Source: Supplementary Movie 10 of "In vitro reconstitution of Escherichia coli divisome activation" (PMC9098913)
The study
The authors put purified E. coli cell division proteins on glass-supported lipid bilayers and use fluorescence microscopy to study FtsA, a membrane anchor for FtsZ filaments. They compare wild-type FtsA (WT) with the hyperactive mutant FtsA R286W.

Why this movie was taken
It follows individual FtsA molecules on the membrane for single-particle tracking. There are no cells. A trace of Cy5-labelled FtsA (50 pM on the movie card; the methods say 35 pM) is mixed with unlabelled FtsA of the same version, so bright spots report single labelled molecules and most of the protein is unseen. FtsZ is not listed among the components. Top row, green: Cy5-FtsA WT. Bottom row, cyan: Cy5-FtsA R286W. Columns, left to right: 0.1, 0.2, 0.4 and 0.8 µM bulk FtsA. TIRF microscopy, 125 ms between frames, 50 ms exposure; the printed clock runs from 00:00 to 00:40 min (read as 40 s). Scale bar 5 µm.

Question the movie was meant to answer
How do single FtsA molecules move on the membrane and how long do they stay, and does this depend on the protein version or the bulk concentration?

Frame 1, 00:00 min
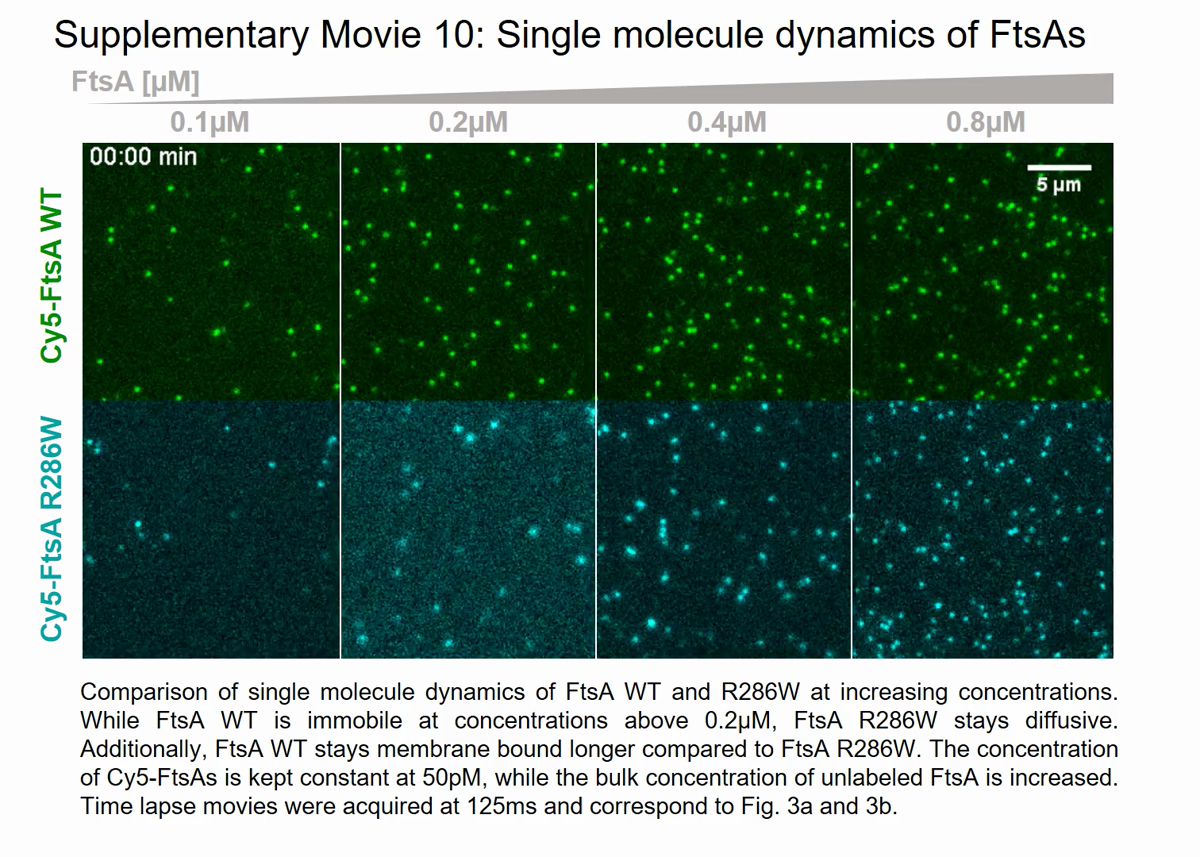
FtsA is an actin-like protein that binds the membrane through a C-terminal amphipathic helix. In E. coli it tethers FtsZ filaments and helps relay activation to the division machinery. A single helix grips lipid weakly, so self-assembly should strengthen attachment by pooling many anchors. In other work, WT FtsA forms closed minirings on lipid monolayers, whereas R286W alone forms mostly short, single, curved arcs and makes many double filaments once the FtsN tail is added (PMC7613929). Here FtsA sits on a bilayer without FtsZ filaments, so its behaviour should reflect lipid binding and its own assembly. The labelled molecules will show how fast each version diffuses and how soon it leaves.

Both versions are already membrane-bound, and TIRF picks out the labelled molecules at the bilayer as discrete spots. WT spots rise from sparse at 0.1 µM to dense at 0.4 µM, with little further gain at 0.8 µM; R286W starts sparser and becomes crowded only at 0.8 µM. Because tracer is constant, unseen FtsA probably recruits or retains labelled molecules through co-assembly. WT spots are mostly compact, while several R286W spots look blurred, perhaps from movement during exposure, although focus could contribute. The haze around R286W at 0.2 µM may be display scaling, and one frame cannot establish mobility or residence time.

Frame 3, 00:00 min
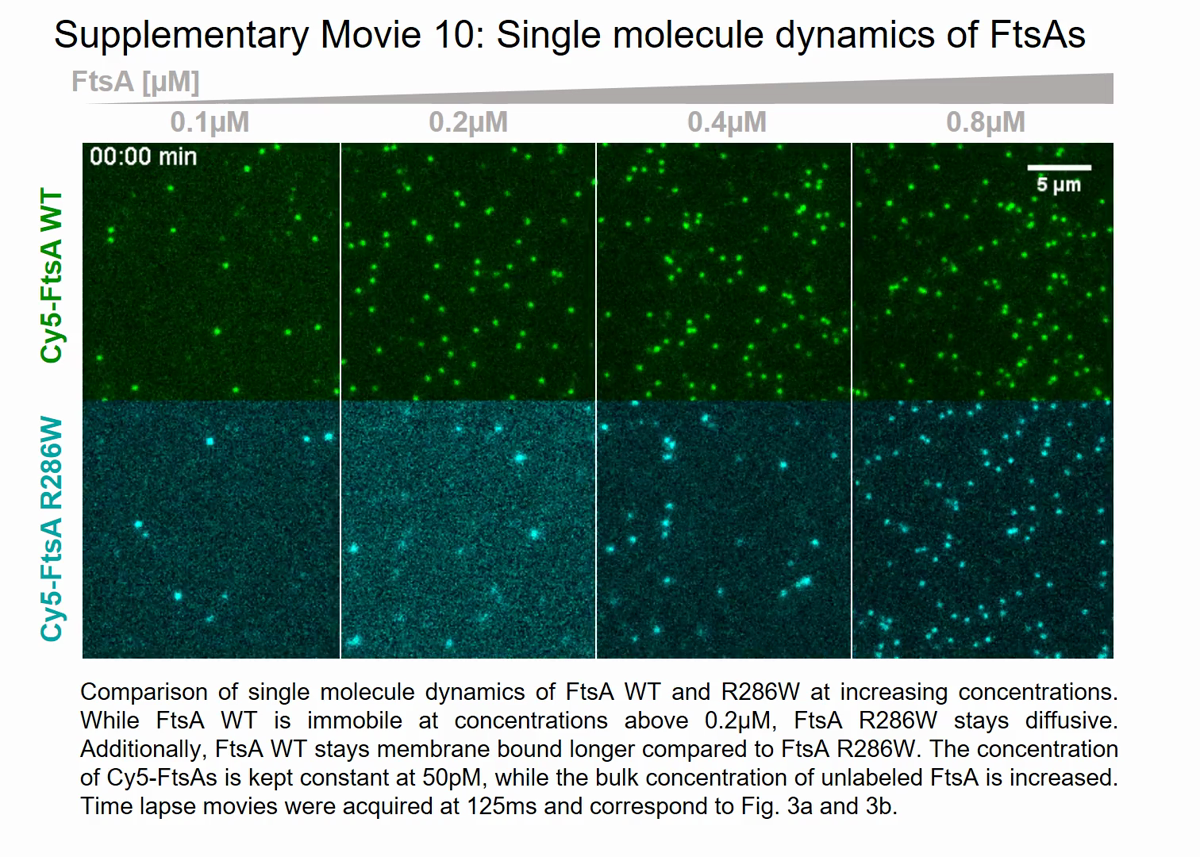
Membrane-bound FtsA already behaves differently in the two versions within this fraction of a second. Nearly all bright WT molecules at 0.2 µM and above keep their positions, as expected if each is held by a larger unlabelled assembly that pools many membrane helices, though so short a look would also miss slow drift. Several WT molecules also stay put at 0.1 µM, while a few fainter ones disappear, so some retention occurs even at low density.

R286W turns over or moves much more. At 0.1 µM almost all the spots have been replaced, with one molecule near its original site, perhaps held by a small assembly or a bilayer defect. At 0.2 and 0.4 µM a few persist while many vanish or appear elsewhere, and the 0.4 µM population halves, from about 56 spots to 28. WT at 0.4 µM loses only about a seventh over the same moment, so the mutant sheds or bleaches labelled molecules unusually fast when imaging begins. New spots require arrival from solution or lateral movement. These frames cannot separate the two. At 0.8 µM about a fifth of the R286W spots go while most of the rest persist, suggesting that crowding partly stabilises the mutant too.

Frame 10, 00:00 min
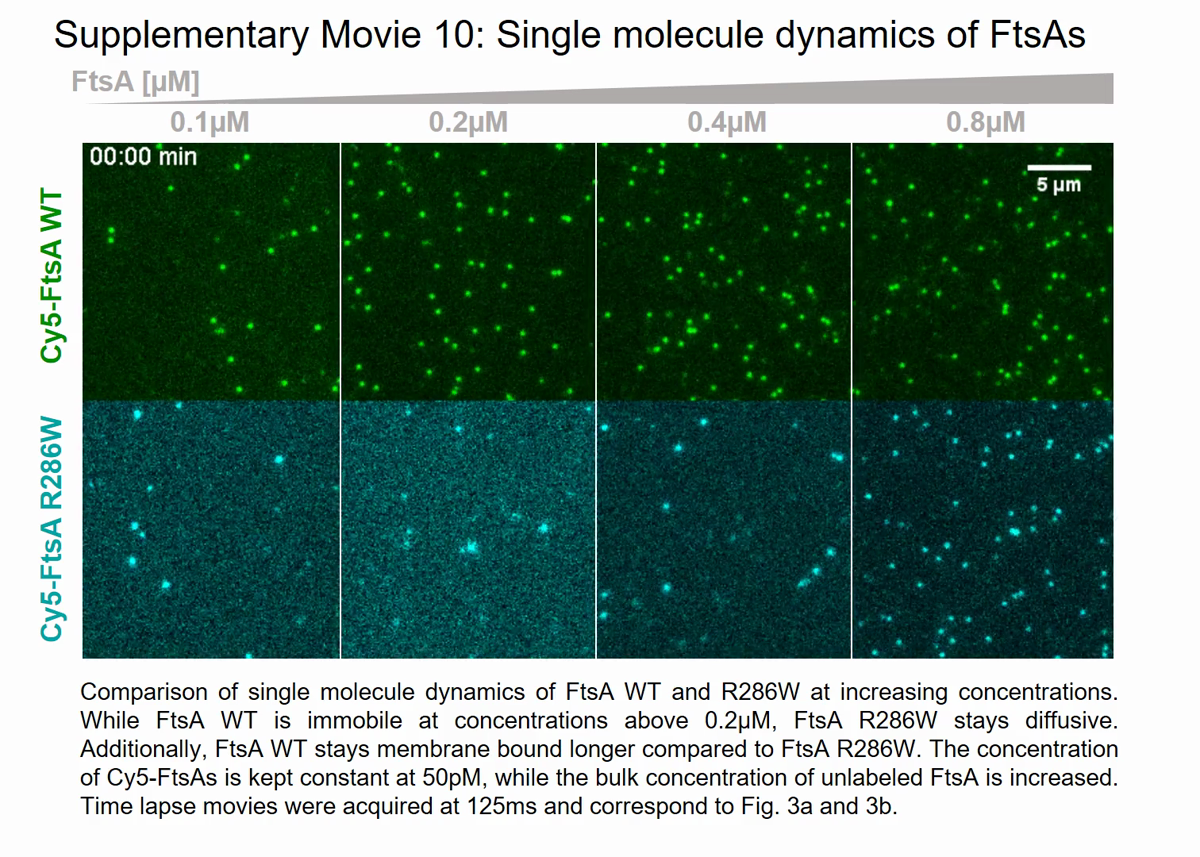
FtsA WT continues to behave as if assembly anchors it, most clearly at high concentration. At 0.4 and 0.8 µM about four in five bright molecules hold their sites across these successive exposures, less than a second by the stated frame interval. At 0.2 µM only a little over half stay within about 0.4 µm and others have crept further, so WT there is bound but already drifting. Unlabelled FtsA subunits are probably what holds the fixed molecules. At 0.1 µM WT is mixed: a few molecules, including a close pair, stay put while others appear, shift or disappear, as expected if fewer partners are available.

R286W at 0.1 µM now gives better evidence for lateral diffusion. Some spots pause, then reappear roughly a micron away, although unbinding of one molecule and landing of another could mimic a step. One site loses its bright molecule and later holds one again, beside a fainter molecule that never leaves, suggesting a bilayer defect, a small assembly or dye blinking. At 0.2 and 0.4 µM a few mutant molecules also stay fixed, so R286W is not uniformly mobile. At 0.8 µM many hold position, yet the population thins, through detachment or bleaching. Weaker or more dynamic self-association could explain the mutant's exchange.

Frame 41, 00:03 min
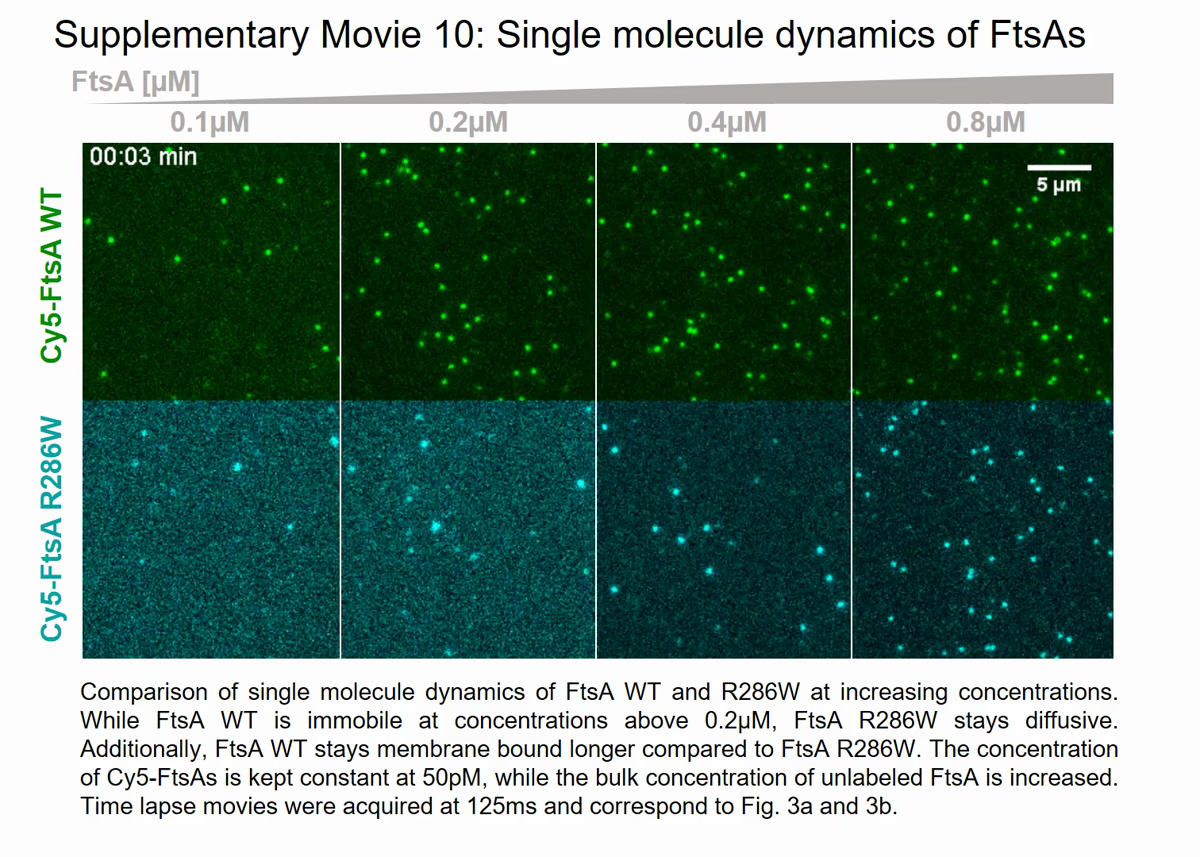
Over about three seconds, the strength of FtsA WT anchoring separates by concentration. At 0.4 and 0.8 µM many labelled molecules still occupy their starting sites, including a tight group at 0.4 µM, as expected for subunits held in extended assemblies. At 0.2 µM some remain, but many have gone and others have settled in new places, as expected for molecules that drift. At 0.1 µM most have been replaced, with a few sites still occupied.

R286W now shows lateral diffusion directly. At 0.2 µM one bright molecule wanders nearly 3 µm in just over a second, in small steps of a few tenths of a micron per exposure that can be followed without a break, so exchange need not be invoked for it. Nearby, one faint site stays fixed, perhaps at a bilayer defect or in a small assembly, while other faint molecules creep by 0.4–1 µm or so. At 0.4 µM nearly all positions change while the number bound stays similar, so movement or arrivals balance losses. At 0.8 µM some mutant molecules persist, probably slowed by weaker, reversible contacts.

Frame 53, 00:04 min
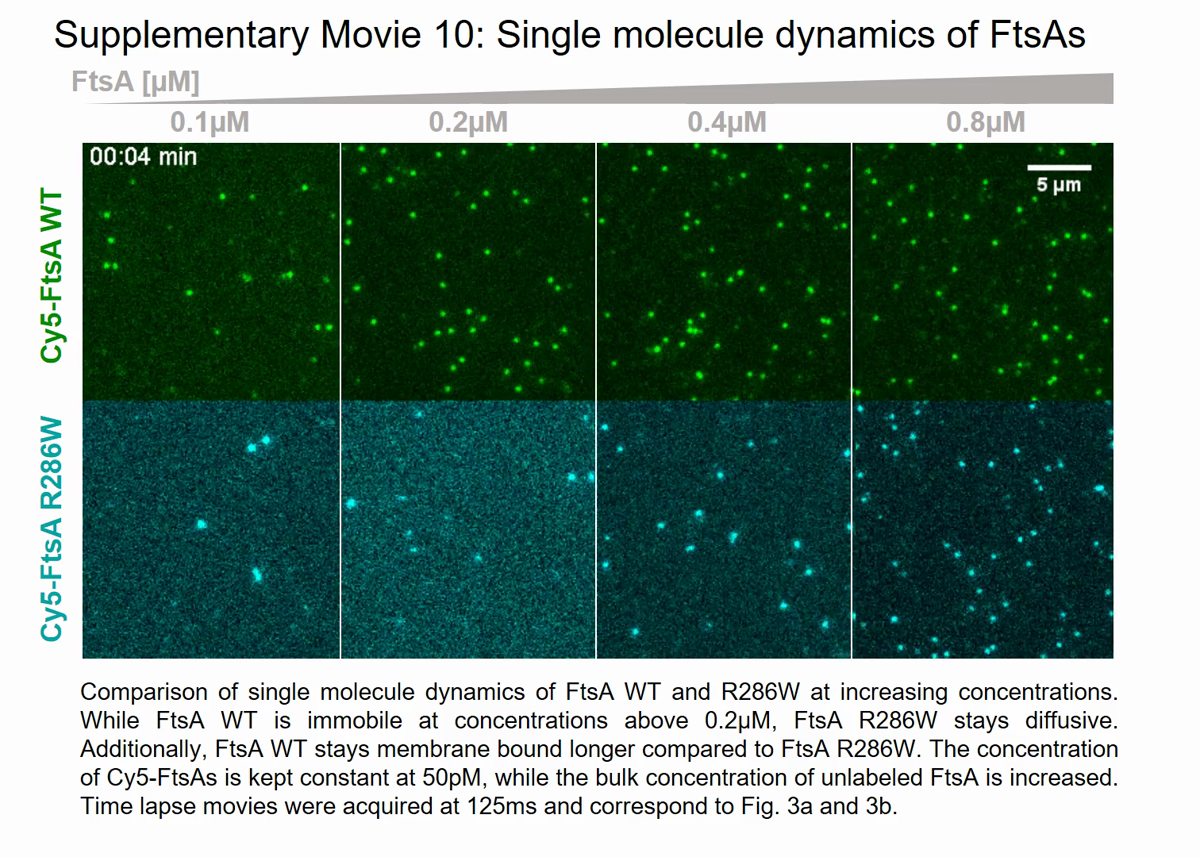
FtsA WT at 0.1 µM now looks slow-moving as well as short-lived, the behaviour expected of single subunits or small oligomers dragging a few membrane helices. One molecule drifts in small steps for over a micron until it sits beside a fixed neighbour, while another lands and holds its site for most of the interval. Turnover there is therefore joined by slow diffusion. At 0.2 µM several WT molecules stay or shift by less than about a micron, an intermediate state. At 0.4 and 0.8 µM most remain locked in place.

R286W is much more mobile: at 0.1 µM bright molecules change position at nearly every look, too far for certain linking, so diffusion and exchange both remain possible. At 0.2 µM the bright molecule near the faint ones pauses, shifts by about a micron, then is lost from that spot. One faint site stays exactly put and may mark a trap, whereas the other faint molecules drift by a quarter to three quarters of a micron within a second, so they are slow rather than fixed. At 0.4 µM positions rearrange without depletion. At 0.8 µM most mutant molecules hold over this second or so, so crowding delays their escape.

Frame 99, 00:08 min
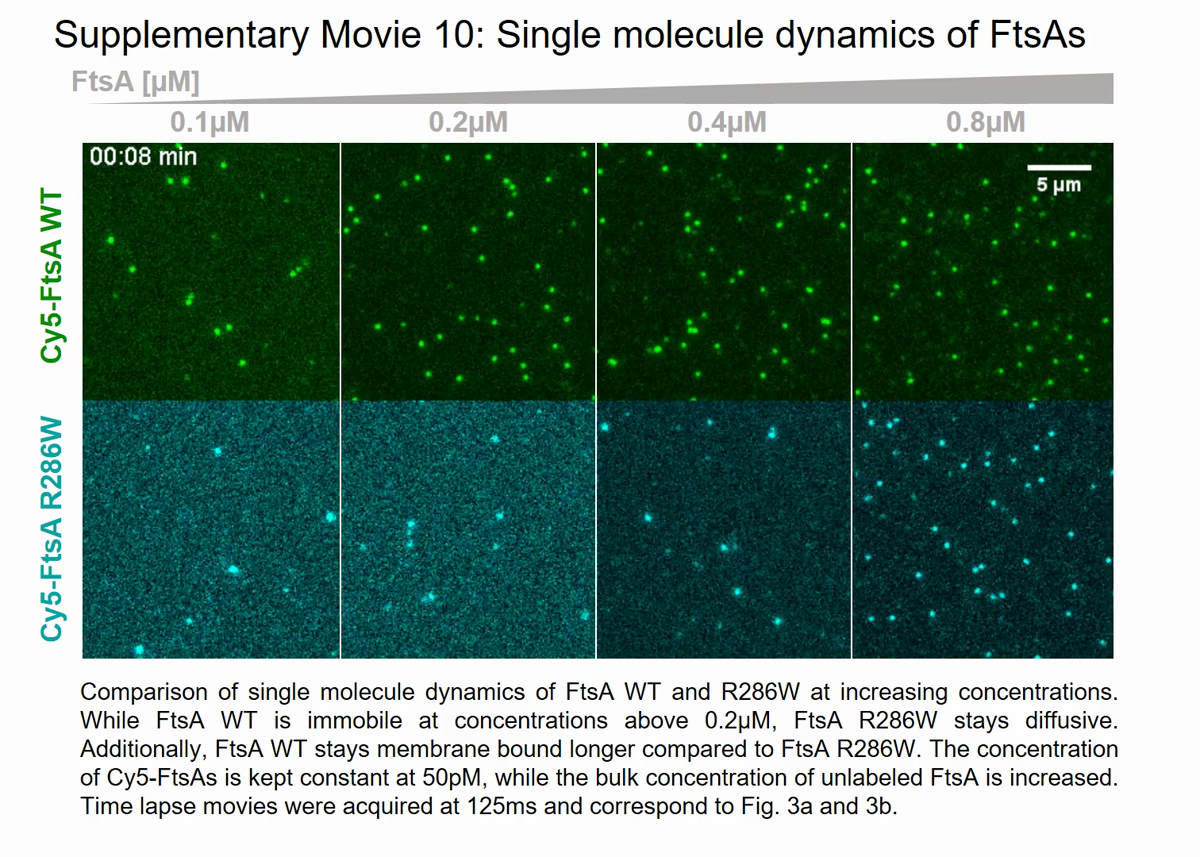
FtsA WT at 0.4 and 0.8 µM stays anchored over about four more seconds: many molecules, including the tight 0.4 µM group, still hold their sites, as expected for subunits sharing many membrane contacts in an unlabelled assembly. At 0.2 µM, several WT molecules remain but have crept by around three quarters of a micron, while a local cluster thins. Small assemblies that drift slowly and exchange subunits could explain this. At 0.1 µM two molecules hold their sites to within about 0.1 µm throughout, and one gains a close neighbour that shifts slightly, so even sparse WT can be held, perhaps by a small oligomer or a bilayer defect.

R286W remains much more dynamic. At 0.8 µM only a minority appear to keep their sites, so crowding slows the mutant without locking it down. At 0.4 µM nearly all rearrange and the bright molecules fall by roughly half; unbinding, bleaching or chance fluctuation are all possible. At 0.2 µM one faint site persists unmoved and a bright molecule now sits beside it, consistent with transient trapping there.

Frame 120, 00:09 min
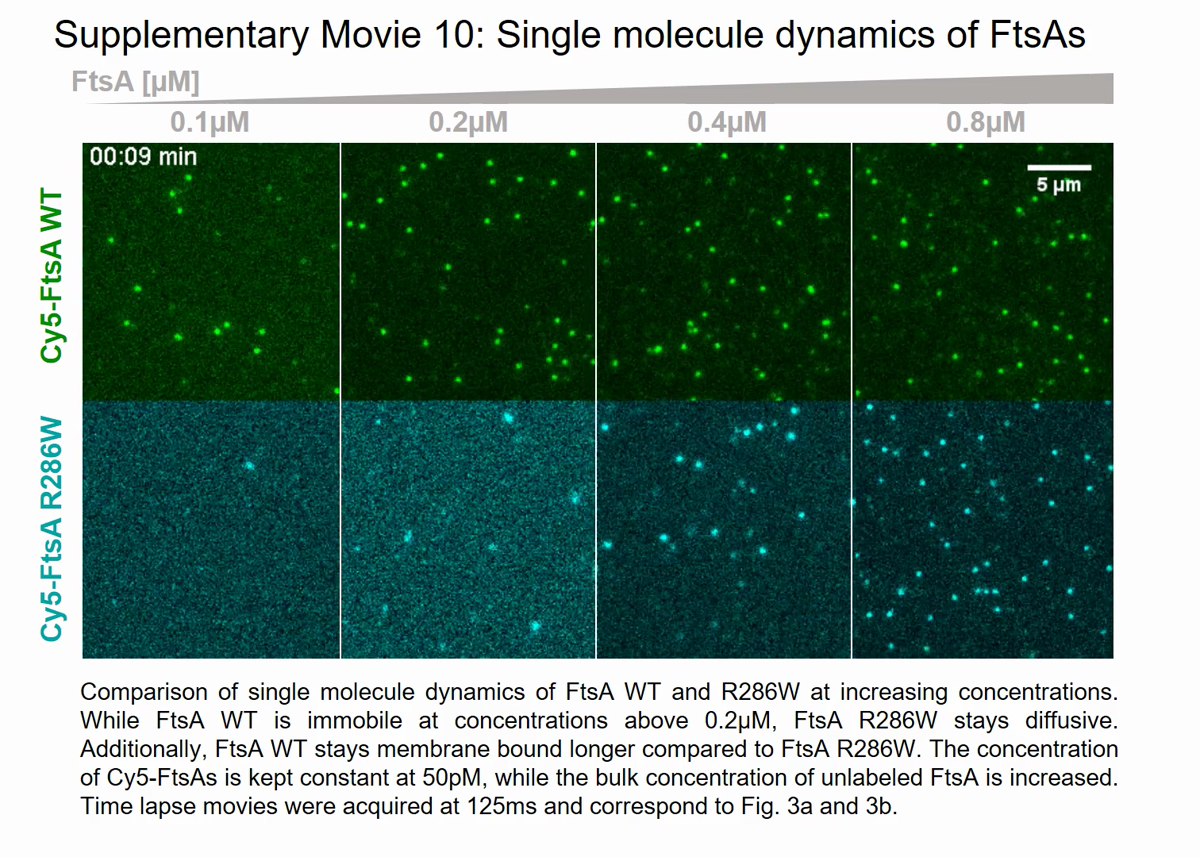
FtsA R286W exchanges quickly while holding a changeable bound population. At 0.4 µM its count climbs back through the interval to nearly twice the last view, including a loose group of new molecules, so the earlier halving was probably fluctuation in binding and movement rather than lasting bleaching. At 0.1 µM the number bound swings between several and one, too variable to call depletion. At 0.2 µM one faint site stays occupied while bright molecules come and go around it, again suggesting a trap. At 0.8 µM many mutant molecules hold their sites over this second or so, more than over the previous four, as expected from crowding contacts that delay escape.

FtsA WT at 0.1 µM gives its clearest slow diffusion yet: two molecules drift about 1.5 µm in small, followable steps, while a close pair and a lone molecule barely move. At 0.2 µM several creep by less than a micron, and at 0.4 and 0.8 µM many remain fixed, consistent with progressively larger assemblies.

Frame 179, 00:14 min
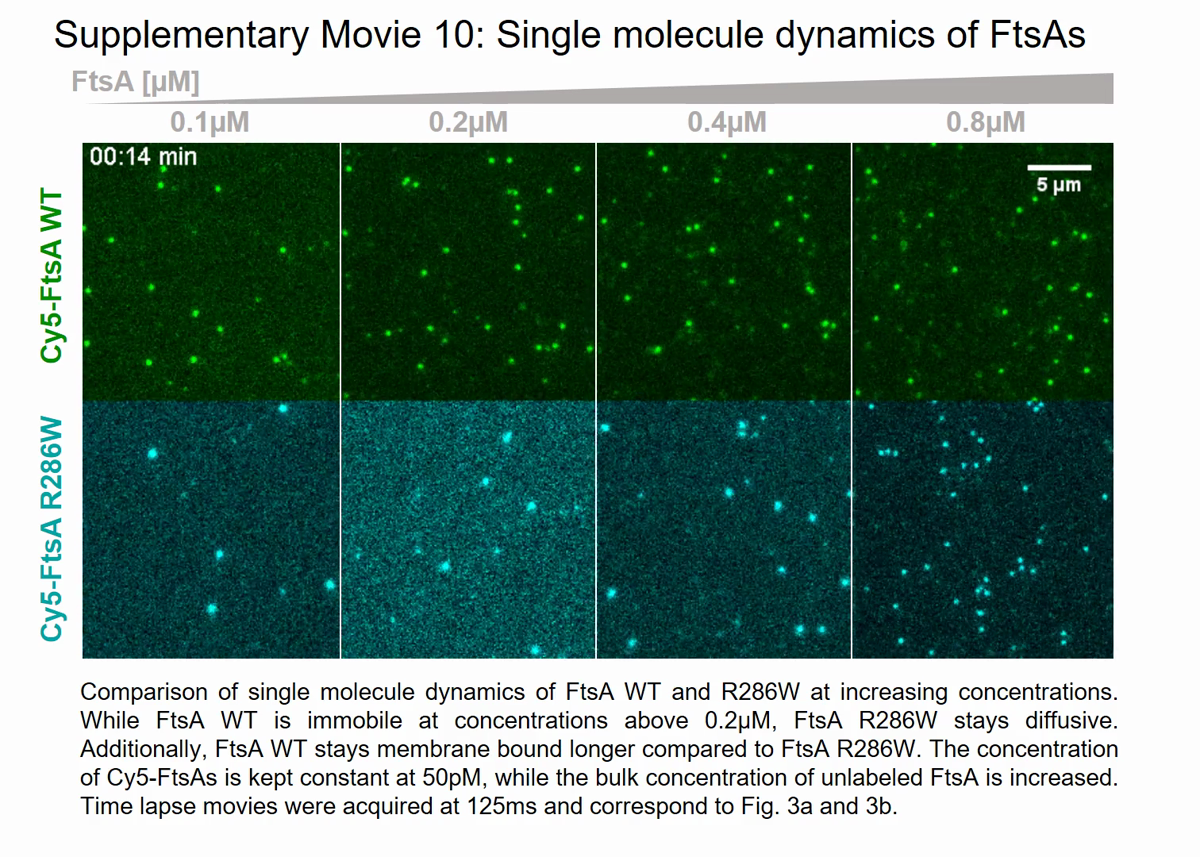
FtsA WT at high concentration proves long-lived rather than permanently locked. At 0.4 and 0.8 µM, a substantial set of molecules holds its sites over these five or so seconds, including the bright one in the tight 0.4 µM group. The visible populations nevertheless thin, most at 0.4 µM, where about 50 spots become 35, through loss of subunits from a largely static assembly or bleaching. At 0.2 µM, most WT positions have changed, and the few possible matches lie within about a micron or so. At 0.1 µM, two sites are occupied throughout amid widespread rearrangement.

R286W keeps exchanging with little net loss at low concentration. At 0.1 µM the field spends two seconds or more with bright molecules often down to one or none, then rebounds to five or more, so fresh molecules must land. At 0.2 µM, the one fixed faint site empties midway, while other faint molecules creep by half a micron to a micron, so if it was a trap it held its molecule only for a limited time. At 0.8 µM, the mutant rearranges into loose groups while its number slips by about a fifth. Shared patches of unlabelled FtsA could retain neighbours this way, but chance clustering remains possible.

